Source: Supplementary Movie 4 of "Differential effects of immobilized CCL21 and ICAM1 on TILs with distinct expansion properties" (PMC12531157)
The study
The authors expand tumor-infiltrating lymphocytes (TILs) from patients' tumors in culture, with or without a surface coated with CCL21 and ICAM1, and test how the expanded TILs act on melanoma cells from the same tumor.

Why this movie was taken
It is the no-TIL control for the killing assay with TIL sample T459. Patient melanoma cells from that tumor were labeled with CFSE (green), seeded in a 96-well plate and left 4 h to attach. No TILs were added. Propidium iodide in the medium reports dead cells; its colour is not stated, but is presumably the red/orange. Grey is oblique illumination. Single panel, 20x objective. The methods give one image every 5 min for 48 h, whereas the caption mentions a 72 h assay; no clock is printed, so the exact span is unsure. Scale bar 50 µm.

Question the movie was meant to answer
How do the melanoma cells behave over time in the absence of TILs, in shape, number, green signal and cell death?

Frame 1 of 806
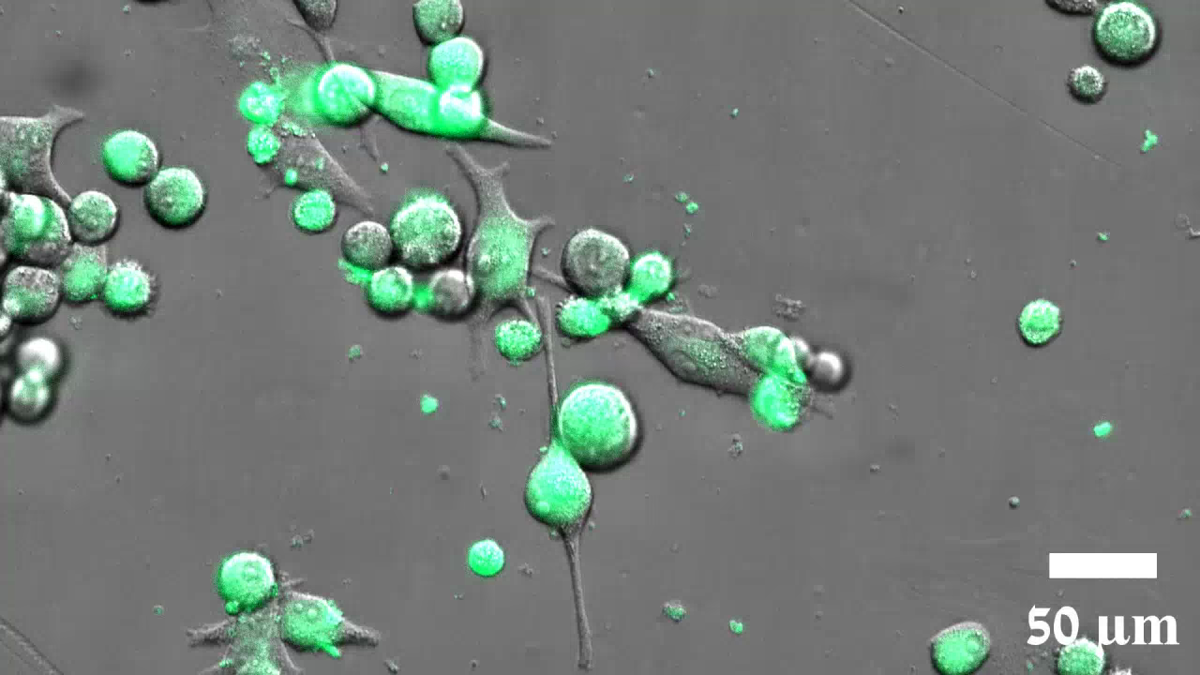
These are melanoma cells from patient tumor T459, alone on plastic without the tumor-infiltrating lymphocytes that might kill them, so the movie measures how well they attach, move, divide and survive unaided. Live-cell esterases convert CFSE into a fluorescent form that binds intracellular proteins; it is halved at each division and also fades as labeled proteins turn over, while a ruptured membrane can let it leak out. Propidium iodide does the reverse: it enters only cells whose membrane has failed, and brightens on nucleic acid.

About 4 h after seeding, the population is only partly attached. A minority of cells have spread through integrin adhesion and actin-driven protrusion, reaching out tapered processes, including a bipolar cell with two long, thin extensions and a multipolar cell in the central cluster. Most are still round, singly or in clumps, and some sit on spread neighbors. These could be slow to attach, in mitosis, or already failing; the small, rough-surfaced ones are probably blebbing or stressed. CFSE varies widely between cells, probably from uneven loading and differing size and thickness, and small labeled fragments suggest some cells broke up during preparation. No clear propidium iodide signal is visible, so membranes appear largely intact at the start.

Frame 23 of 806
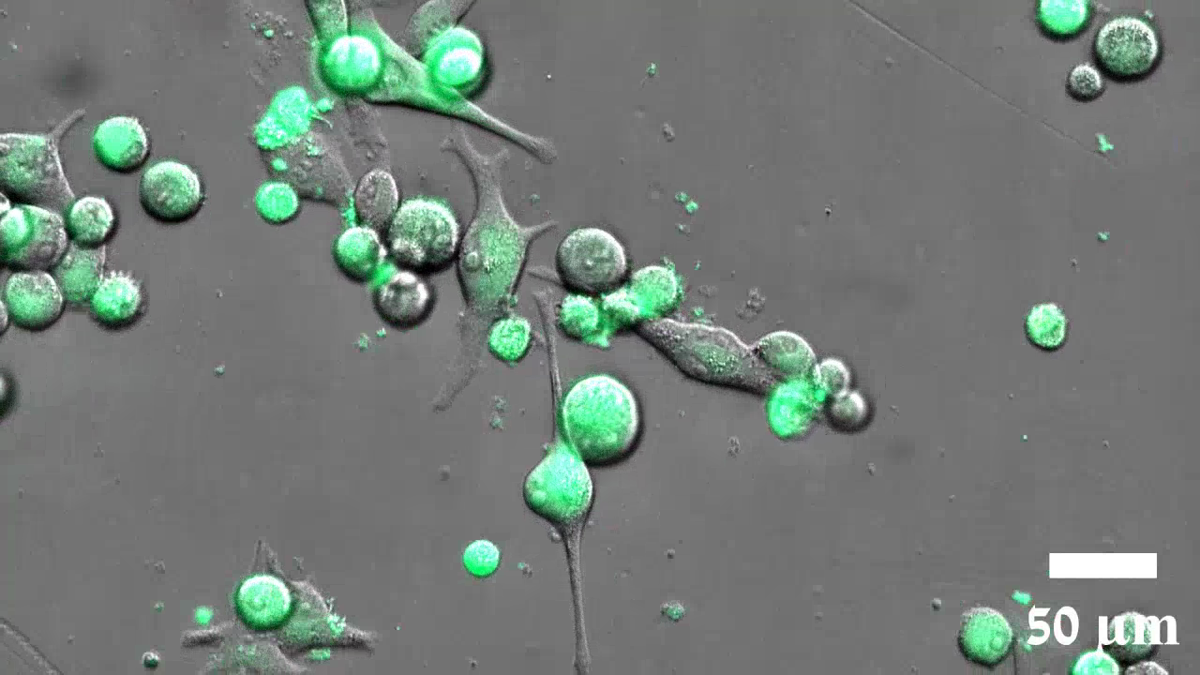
Over roughly two hours, attachment continues, but only in a few cells. The central multipolar cell lengthens its rear process into a long, flat extension, fastest in the first half of the interval, while its opposite processes hold their positions. Actin polymerization probably pushes this membrane out, and new integrin adhesions hold it. In the neighboring clump, a round, CFSE-poor cell becomes tapered and flatter, so at least this one was a slow attacher rather than dying or in mitosis. The large spread cell above shifts its body away while its tail tip stays anchored, stretching the tail as in a migrating cell whose rear adhesions have yet to release. Its CFSE looks dimmer, probably because the cell is thinner rather than losing dye.

Most round cells remain round, including those riding on spread neighbors, and the bipolar cell barely changes. I see no completed division and no clear propidium iodide uptake, so the persistently round cells have probably kept intact membranes, though this does not show that they are healthy.

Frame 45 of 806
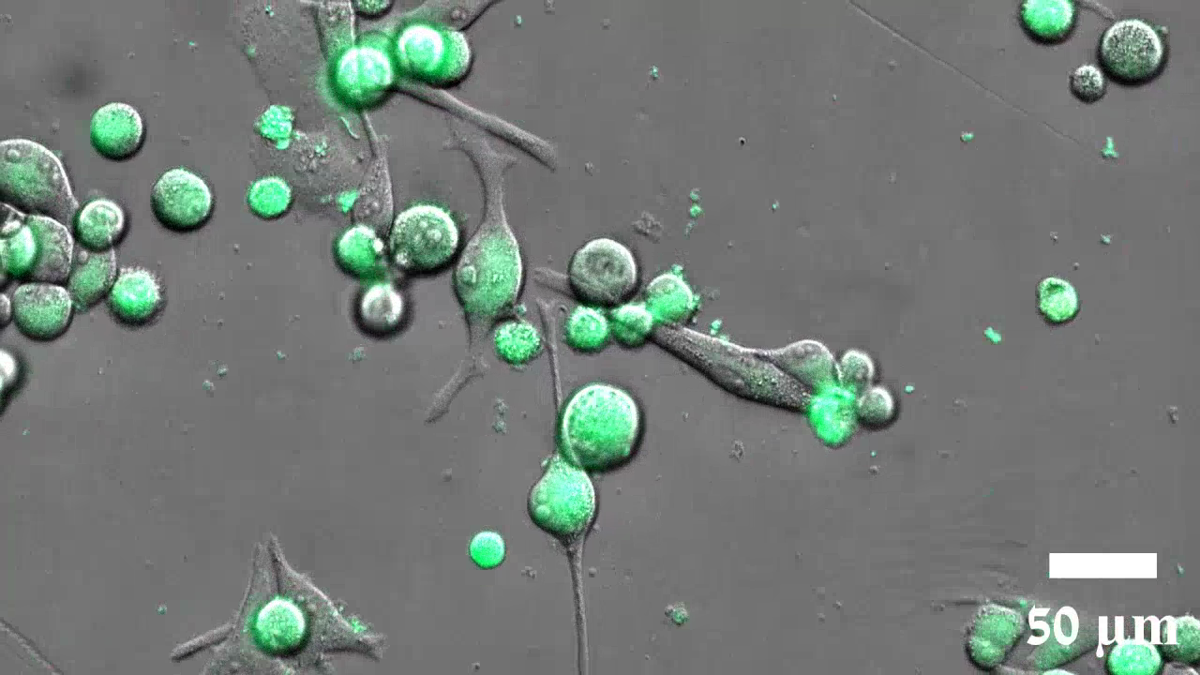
The attached cells are now remodeling their shapes by choosing which protrusions to keep. The central multipolar cell holds its two end processes but withdraws its side process, mostly in the last third of these two hours, and its body narrows into a spindle. Lost adhesion and actomyosin pulling probably draw the unsupported arm in. The large cell above keeps its tail tip anchored while its body moves away; the tail thins to a cord and loses CFSE signal. This supports thinning rather than dye loss, as cytoplasm moves forward.

The elongated cell to the right of center lengthens by about 14 µm, carrying the small round cells at its far end with it, so these passengers are moved by a host rather than crawling. The tapered cell in the clump draws out a slender process. At the lower right edge, one formerly round cell has elongated, another slow attacher.

Most round cells stay round. I see no completed division and no clear propidium iodide uptake.

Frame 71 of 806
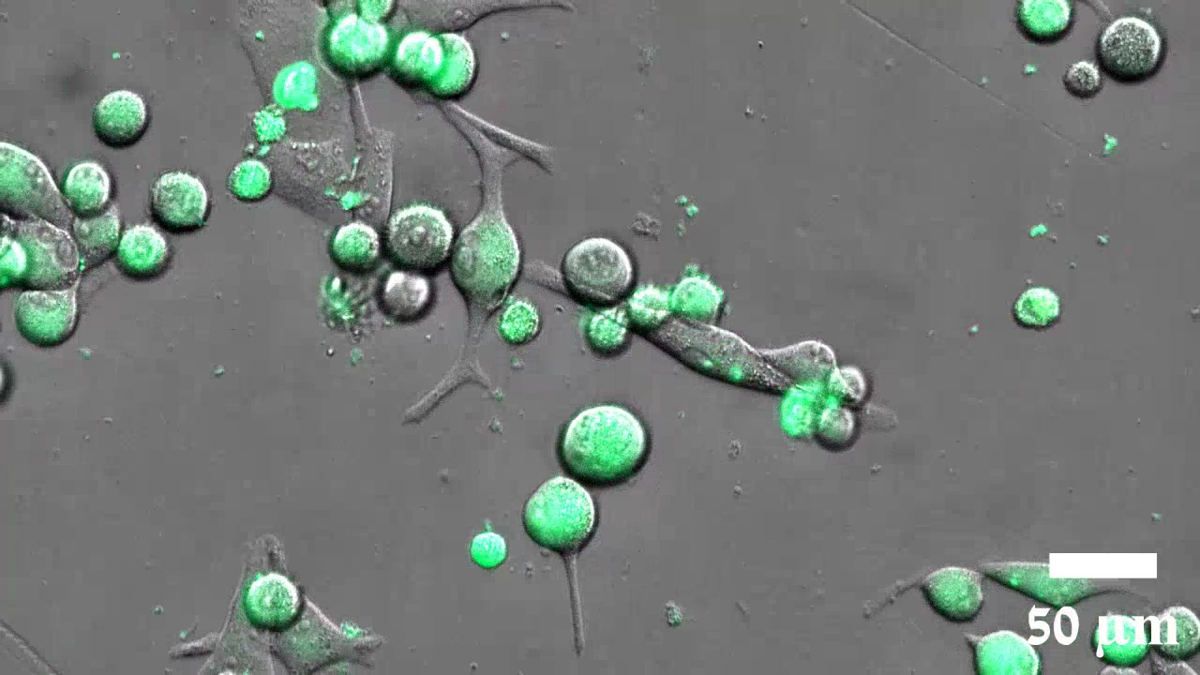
Cells that had attached can let go again. The bipolar cell keeps its two long processes for about 80 minutes, then loses the upper one within roughly 25 minutes. Its body rounds up and shifts away, and the lower process shortens. The sudden retraction suggests that the tip adhesions failed and cortical tension, helped by actomyosin, pulled the arm in. The cell could be repositioning or rounding for mitosis, but I see no division.

The central cell does the opposite. It forks its lower end process and extends the tip, while its upper end creeps as a thin sheet along the tail of the large cell above, so it is still testing where to adhere and may be using its neighbor as a guide. That tail itself stays a narrow strap with its tip fixed, as expected of a trailing process whose rear adhesions have not released. At the lower right, one cell sends out a slender process.

Below the large cell, CFSE-labeled fragments appear beside its round neighbors and accumulate. This is probably a small cell breaking up, perhaps by apoptosis, which can initially exclude propidium iodide; no clear uptake is visible. If so, some loss occurs without TILs.

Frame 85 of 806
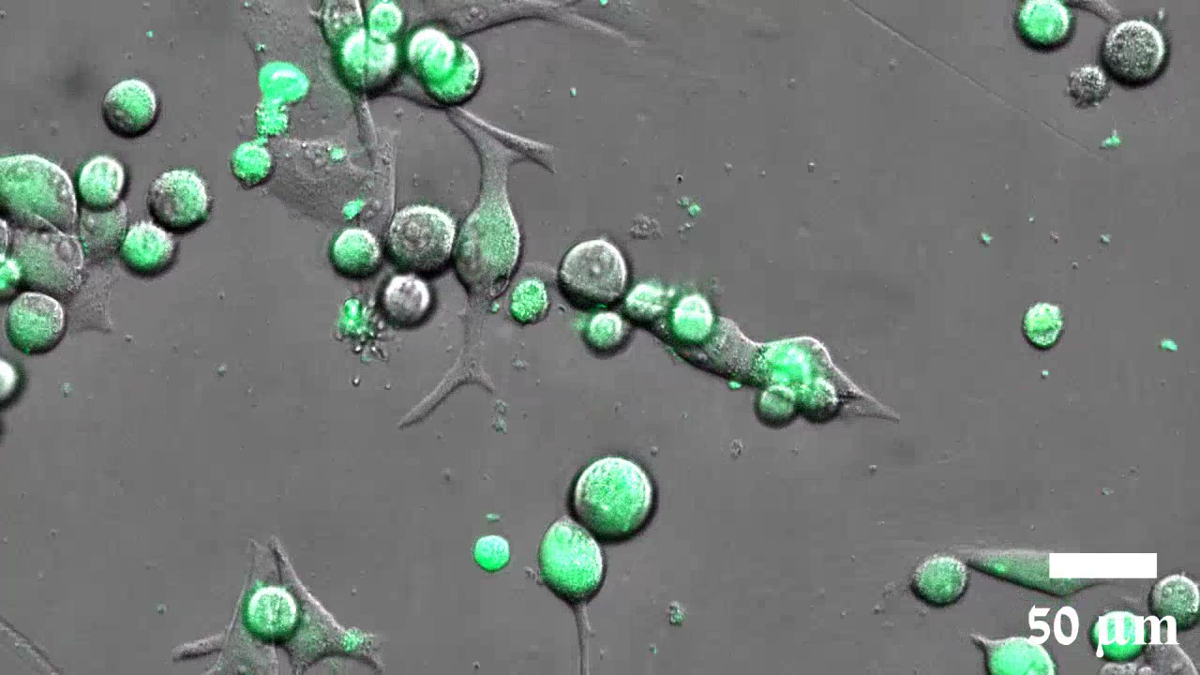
The formerly bipolar cell is repositioning, and the mitosis reading now looks unlikely. Over roughly 70 minutes its body travels about 20 µm toward its one remaining process, becoming oval along that axis while the process tip moves farther out. Adhesions at the tip probably hold while actomyosin draws the body after it. The large round cell touching it moves about as far in the same direction, so it is probably towed through cell-cell contact.

Elsewhere, spreading and withdrawal still coexist. A cell in the left clump pushes out a thin, flat sheet, and the elongated cell forms a firmer, pointed front as its round passengers rearrange over it. At the lower right, the cell that had sent out a slender process loses it and rounds up, so attachment remains reversible.

The fragmenting cell below the large spread cell remains a cluster of bleb-like pieces, consistent with but not proving apoptosis. I see no completed division or clear propidium iodide uptake.

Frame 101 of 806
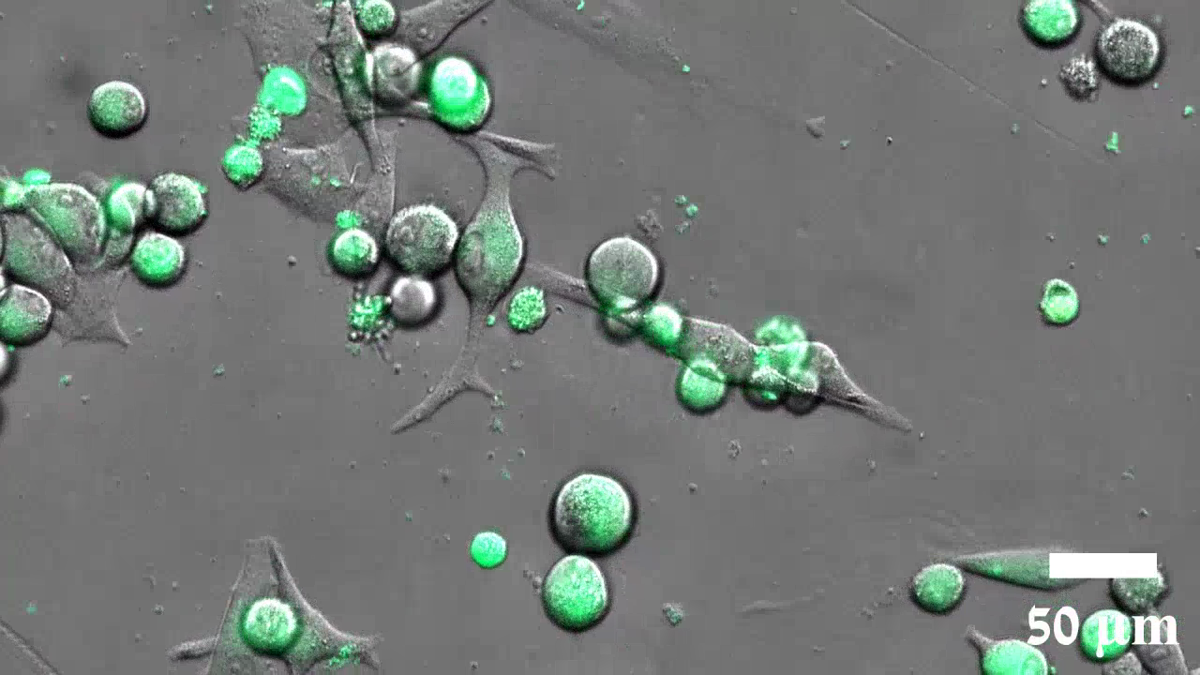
The formerly bipolar cell has now given up its last long process and become round. Its body first moves about 15-20 µm toward the process tip, which then disappears within about 25 minutes, and movement nearly stops. This timing supports adhesion-based pulling, followed by tip release or absorption of the process into the body. The cell could be reattaching poorly or rounding for mitosis, so I dismissed mitosis too firmly; no division is visible yet. Its round partner follows and stays in contact, while its CFSE becomes uneven, perhaps because the cell turned or its contents shifted.

The elongated cell extends its front by several micrometers and shows a thin tail more clearly. A round passenger slips from its upper surface to its side, so these contacts are loose. In the left clump, the flat cell pushes its sheet farther out as neighbors pack together.

The isolated small cell at the far right turns so that a CFSE-poor, vacuole-like hollow faces the viewer again. The hollow has come in and out of view for several hours, so it is a standing feature of a barely attached, rotating cell rather than a new change; whether it reflects stress is a guess. I see no clear propidium iodide uptake.

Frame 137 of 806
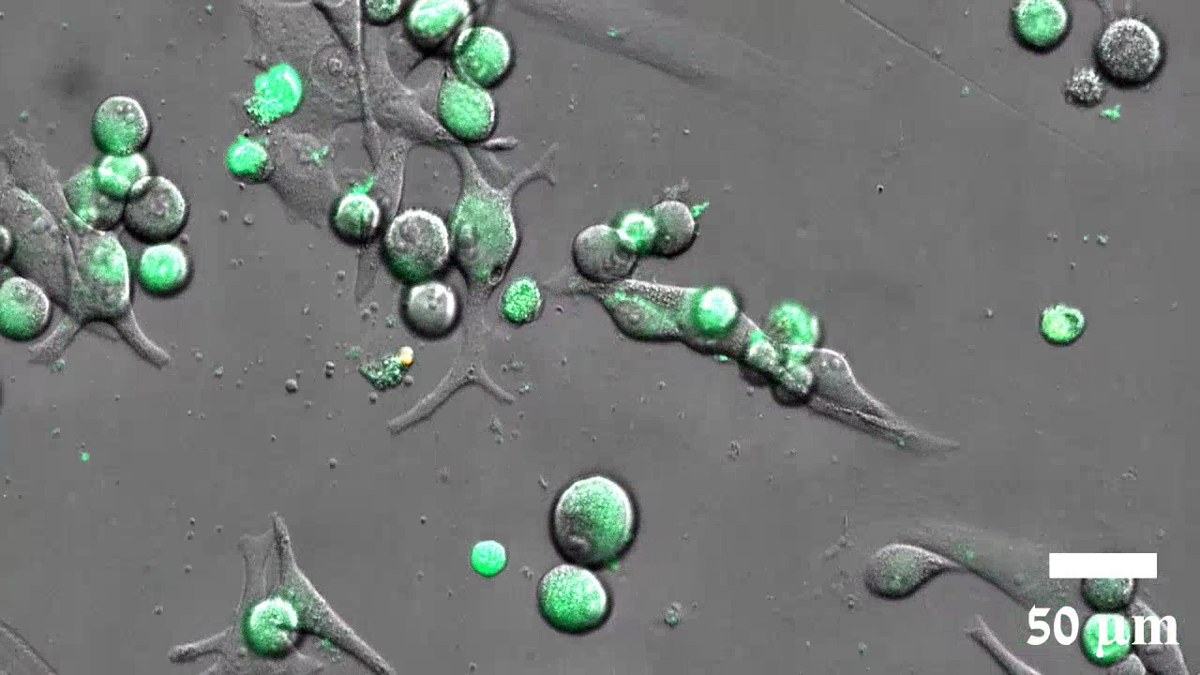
The population now shows its first clear death without TILs. The fragmenting cell beneath the large spread cell swells into coarse blebs and scatters small bodies around itself. One piece balloons into a pale, faintly CFSE-labeled bubble that then vanishes, and over the same half hour another fragment becomes propidium iodide-positive and brightens. Uptake comes about five hours after the breakup began, which fits apoptosis followed by secondary membrane failure. The remaining pieces still hold CFSE, so that dye alone would not reveal the death.

The first division is also clear. The large, CFSE-poor cell resting on the elongated cell has been round since the start. A straight line now crosses it, as aligned chromosomes would; about 10 minutes later it has stretched and pinched with a ruffled surface, and after another 10 minutes two rounded daughters remain, with a bright small neighbor between them. So a cell need not be spread to divide, and at least one long-rounded cell was healthy.

Slow attachment continues: the passenger on the host's side travels about 40 µm toward its rear and flattens into a spindle, so this one actively spreads. At the lower right, a round cell also becomes tapered. The formerly bipolar cell and its partner stay rounded for about three hours without dividing, making poor adhesion likelier than ordinary mitosis.

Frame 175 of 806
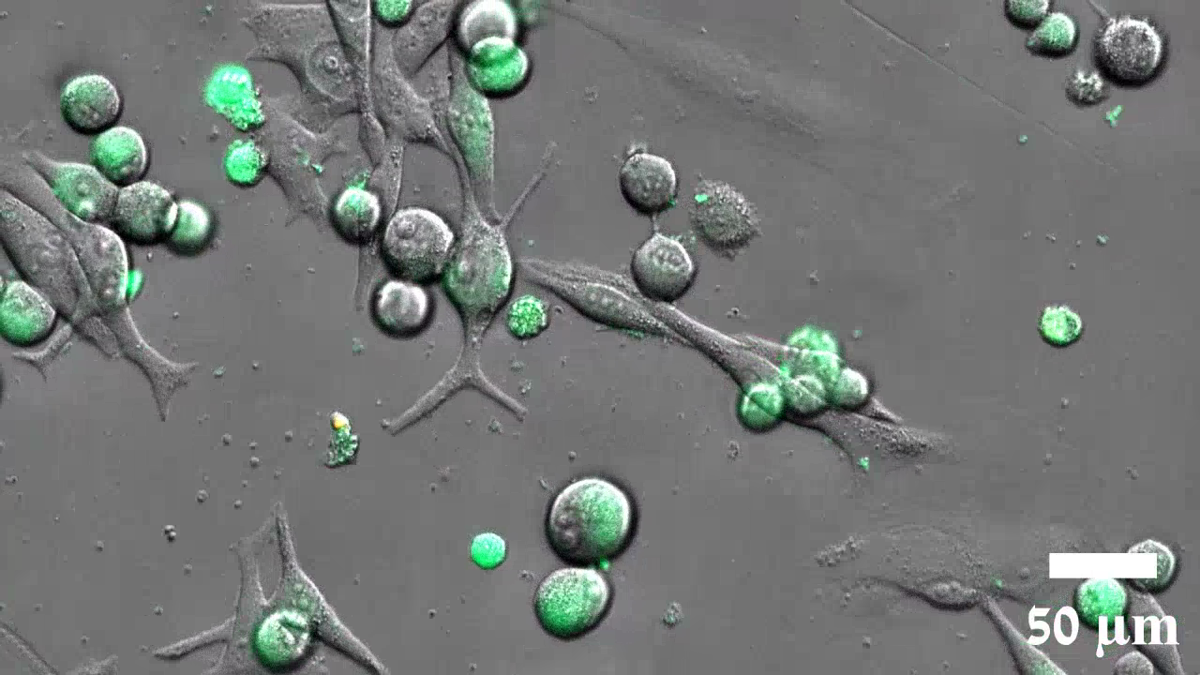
Division and attachment are continuing without TILs. The two sister cells stay round but drift apart, and a thin strand becomes visible between them, probably the cytokinetic bridge that had not yet been cut. At the upper right edge, another round CFSE-labeled cell is replaced within about 10 minutes by two smaller, rough-surfaced cells of similar combined volume, almost certainly a second division; the pair then smooths and rounds.

The small CFSE-bright cell beside the sisters keeps its dye for over two hours, then within about 10 minutes loses about half of its signal and flattens into a wider body with a spiky, filopodia-like rim; most of the rest fades over the next 40 minutes. Spreading thins a cell, but the summed signal falls too, so some labeled material was lost or shed, and bright scraps remain beside it. Membrane rupture would explain the dye loss, yet no propidium iodide enters and the cell widens over the surface rather than breaking up. It is more likely a living cell attaching, with the route of dye loss unknown.

Slow attachment continues elsewhere: a round cell above the central cell stretches into a spindle, and the tapered lower-right cell flattens. The bright passenger slides along its host to join the others.

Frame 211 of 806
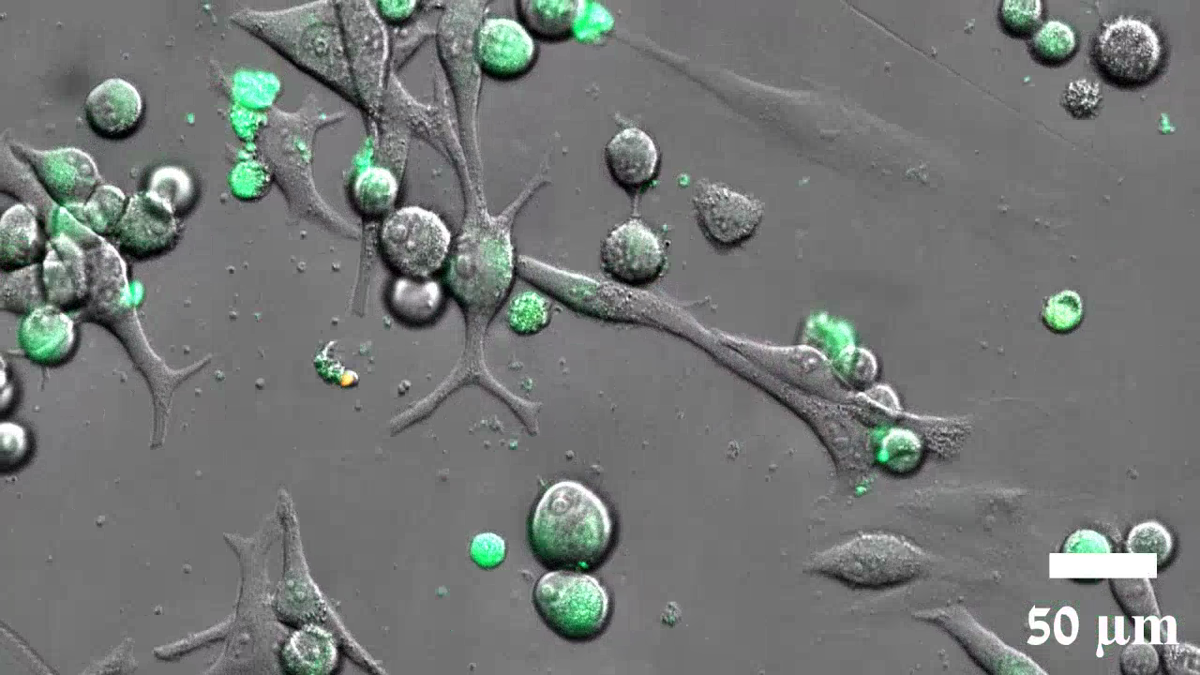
Another clear division comes from a firmly attached cell in the left clump. It stays flat with a visible nucleus for nearly two hours, domes up, and within about 10 minutes is a large sphere crossed by a straight band. The band holds for about 40 minutes while the outline stays circular, so it is probably the aligned chromosomes rather than a furrow; then the sphere splits into rounded daughters within about 10 minutes. Loss of adhesions and cortical actomyosin tension probably drive the rounding. Its tapered neighbor rounds just as fast and also gives way to smaller cells, probably a second division, although crowding hides the outcome.

A CFSE-labeled round cell flattens onto the same clump, so attachment is still continuing. Another beside it loses most of its CFSE within about an hour and becomes highly refractile. It could be leaking, but lifting out of focus is possible.

At the lower right, a broad, thin cell contracts into a compact spindle in the last 30 minutes, either retracting or preparing to divide. The strand between the sisters persists. The cell that had suddenly dimmed beside them stays flat and keeps excluding propidium iodide, which still marks only the earlier dead fragments.

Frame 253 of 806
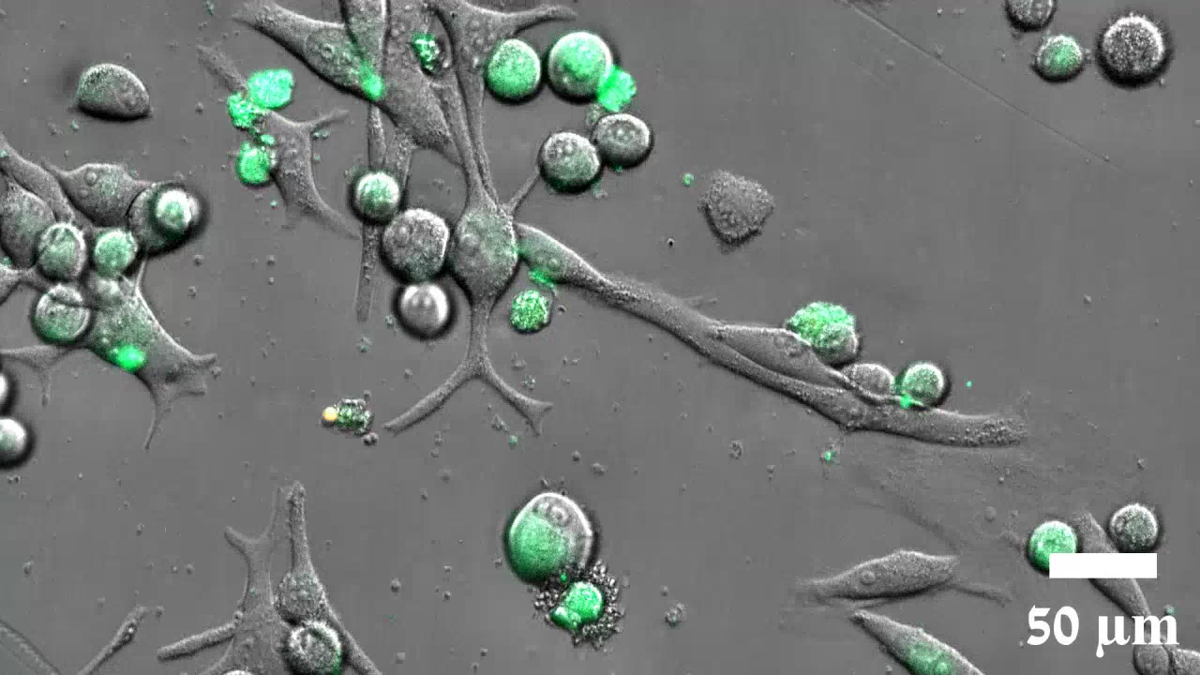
Apoptosis-like death without TILs is now more frequent, although propidium iodide clearly marks only the old fragments. The lower cell of the long-rounded pair stays smooth, then within about 10 minutes breaks into blebs around a shrunken, CFSE-bright core that persists for nearly three hours. Its membrane is probably intact. The small vacuolated cell at the far right is carried about 30 µm to the leading end of a long, thin cell and breaks up there.

The sisters close much of the gap between them within the first half hour and are back in contact about an hour later, so their strand was probably under tension; the pair then settles beside the central cell's arm. The long, thin cell narrows for about two hours, then loses its leading hold. Within about 20 minutes it springs back toward its tail as a compact body with the fragments still stuck to it, and both leave the field. This looks like sudden detachment and recoil rather than migration.

Cells in the left clump flatten again, and the isolated round cell above it begins to spread. CFSE reappears over the refractile cell, so leakage is less likely than a focus change. The lower-right spindle re-extends without dividing, favoring retraction.

